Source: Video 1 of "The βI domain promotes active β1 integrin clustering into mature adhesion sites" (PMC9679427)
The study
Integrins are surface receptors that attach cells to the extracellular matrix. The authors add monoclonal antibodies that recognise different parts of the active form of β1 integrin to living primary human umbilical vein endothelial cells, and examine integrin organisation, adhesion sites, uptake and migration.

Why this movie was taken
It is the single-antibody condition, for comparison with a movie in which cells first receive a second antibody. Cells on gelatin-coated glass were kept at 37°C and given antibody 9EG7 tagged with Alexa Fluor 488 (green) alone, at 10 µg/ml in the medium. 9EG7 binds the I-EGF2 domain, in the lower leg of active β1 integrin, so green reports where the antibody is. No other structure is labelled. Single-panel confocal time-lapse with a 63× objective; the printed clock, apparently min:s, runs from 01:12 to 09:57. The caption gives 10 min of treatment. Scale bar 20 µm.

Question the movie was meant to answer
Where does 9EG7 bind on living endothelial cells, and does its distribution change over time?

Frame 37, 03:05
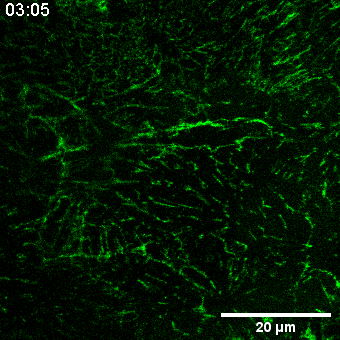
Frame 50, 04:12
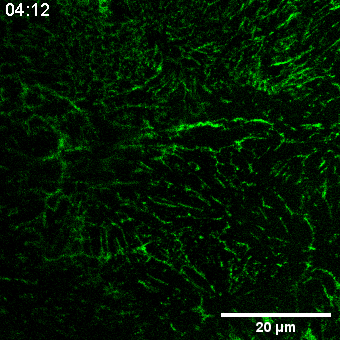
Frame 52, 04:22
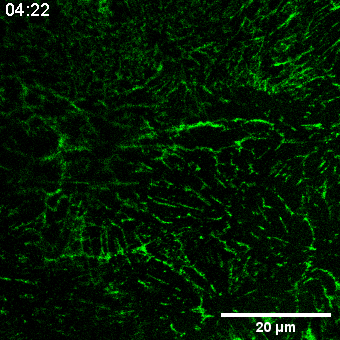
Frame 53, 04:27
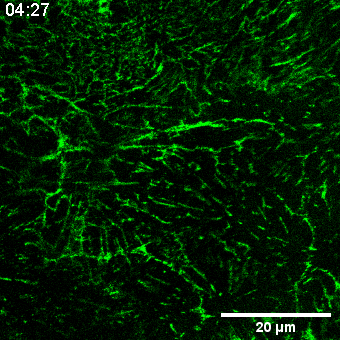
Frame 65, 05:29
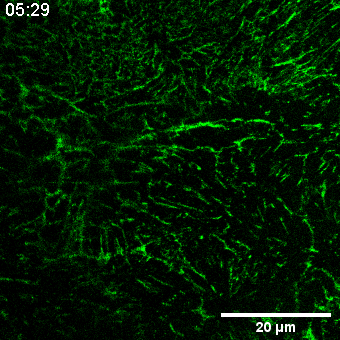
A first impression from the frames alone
The band almost free of active β1 appears to widen as adhesions withdraw from its edge, leaving isolated dots behind. Seen: the lower parallel streaks slide away from the band (about 2 µm in total from my notes). Short streaks on the band's upper side, visible from about 03:05 to 05:55, are missing or displaced later, and by 06:41 the band has an arched upper border. A few compact dots stay fixed inside it to the end, while the arc on its other side does not move. The notes treat the sliding and the empty band separately; together they suggest one process. Inference: one cell's margin may be slowly retracting with its adhesions sliding inward, leaving adhesive remnants on the substrate. Internal translocation of fibrillar adhesions, emptying a zone under an intact cell, would look similar. Focus changes explain some dimming but not directed sliding beside a fixed arc.

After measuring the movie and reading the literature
Adhesion streaks slide; uniform gap widening not found
In one patch beneath living endothelial cells, two of four tracked areas of adhesion streaks slide about 2 µm, but where the edge of the neighbouring dark band can be measured cleanly it stays still, and most of the bright dots in the band were there from the start, so the movie does not show a cell edge pulling back.

First, what is missing. No label marks the membrane, actin or matrix, so whether a cell edge crosses the band cannot be tested in this movie, and the paper's other movies do not supply that test. One field, one cluster and one band were examined.

The sliding is real but local. Two of four tracked streak patches move up and right; the faster covers about 1.9 µm in 6.1 min relative to the arc. The other two move little or turn back. The arc, the stub and the border clump stay within about 1.5 px. Two ridges rise at a steady rate with a residual of about 0.3 px, so focus steps do not explain them.

Widening is not found where it can be measured cleanly. In three of six columns the border of the weaker labelling stays at the same pixel from frame 37 to the end; in these columns the same measure recovers imposed retreats of 6 and 11 px as 6-7 and 11-12 px. The other three columns are ambiguous. Two rise by half-height, in the direction the reader claimed; there, other thresholds give a smaller change or the opposite one, and dots or short streaks set the early value. The bright ridges do withdraw locally by 1.1-1.5 µm, over weak signal that remains, and the lower-left fringe dims. The short streaks at the upper left are displaced and weaker. So the reader saw true local changes; they do not add up to a band that widens throughout.

The dots are mostly not left by this motion. Five of six are detectable in frames 20-24, as soon as antibody labels the field; one appears later. Some fall below the stricter null in frames 31-42, and two tracked dots shift by 2-3 px. Retraction before labelling could still have left them.

I prefer translocation of fibrillar adhesions inside a fixed zone (about 0.65), with local strain of cell and matrix (0.20) and true retraction (0.10) as rivals. This is inference. The cells look confluent under the same treatment in Fig S1, which makes bare glass less likely but does not show this band is covered; Video 5 gives no general rule.

The paper calls 9EG7 labelling stable and shows this field only as three panels; Figs 3, S1 and S3 add no motion measurement. The nearest paper opened, PMC7328166, already states that ligand-bound α5β1 translocates along actin. Little is new: a known process in one small patch.

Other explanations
1. Cell margin retracting during the movie and leaving remnants: about 0.10. For: directed ridge withdrawal, two columns with rising half-height border, dimmer lower-left fringe, one late dot. Against: no border movement in the 3 clean columns with a 6 px control; 5 of 6 dots present early. A partial retreat limited to the ambiguous columns is not excluded.
2. Local strain or contraction of cell and matrix, carrying streaks with it: about 0.20. For: two patches move together and the motion is only roughly along the streak axis. Against: nothing decisive; needs a matrix or actin label.
3. Artefact: for the sliding about 0.03 (fixed references, steady motion; a check drift about 2 px). For the impression of a widening, sharper band: likely contributes, as brightness jumps between frames 94 and 95 (mean 19.7 to 33.5).
4. Band is bare substrate: undecided. Fig S1 shows confluent-looking cells under the same treatment, and some 9EG7-poor areas in Video 5 look 12G10-bright, but correlation in Video 5 is positive (0.28-0.43), and 9EG7-poor tiles are on average 12G10-poorer, which speaks against a general rule.

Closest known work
Nearest opened: PMC7328166, which states, citing Pankov 2000 and Zamir 2000, that ligand-bound α5β1 translocates centripetally out of focal adhesions along actin. Same: active β1-type adhesions moving. Differs: fibroblasts, review statement, no band; direction relative to the cell centre is unknown here. What is left as new: only that a live 9EG7-labelled HUVEC patch does it beside a fixed border.
PMC9462884 (opened): tension-dependent translocation of α5β1, tensin3-talin, U2OS.
PMC10920918 (opened): focal adhesions slide during membrane retraction and αVβ5 scaffold stays behind as retraction fibres; closest to the reader's idea, but C2C12 and αVβ5, and no retraction shown here.
PMC11217342 (opened): contractility-driven centripetal sliding of focal adhesions.
PMC2174533, PMC8335633, PMC3329624: could not be opened; known only from citations.

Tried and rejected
Corrections to my first report: it counted five border columns where six were measured and left out x225-245 (half-height 106 to 91); it claimed a positive control by 'the same measure', but that control used another, capped measure, and only 4 of 11 columns moved the full 11 px. I reran it with matched controls. It also called the dots earlier than the sliding: kymographs show sliding from about frame 20, so dots precede only the reader's interval.
Also: single-threshold borders caught by dots; contiguous border unusable at x225-245 and x325-335 early (starts at its limit); blind dot detection failed in early frames; one PIV tile jumped (5,-10) px and was dropped; Video 5 test gave no inverse relation.

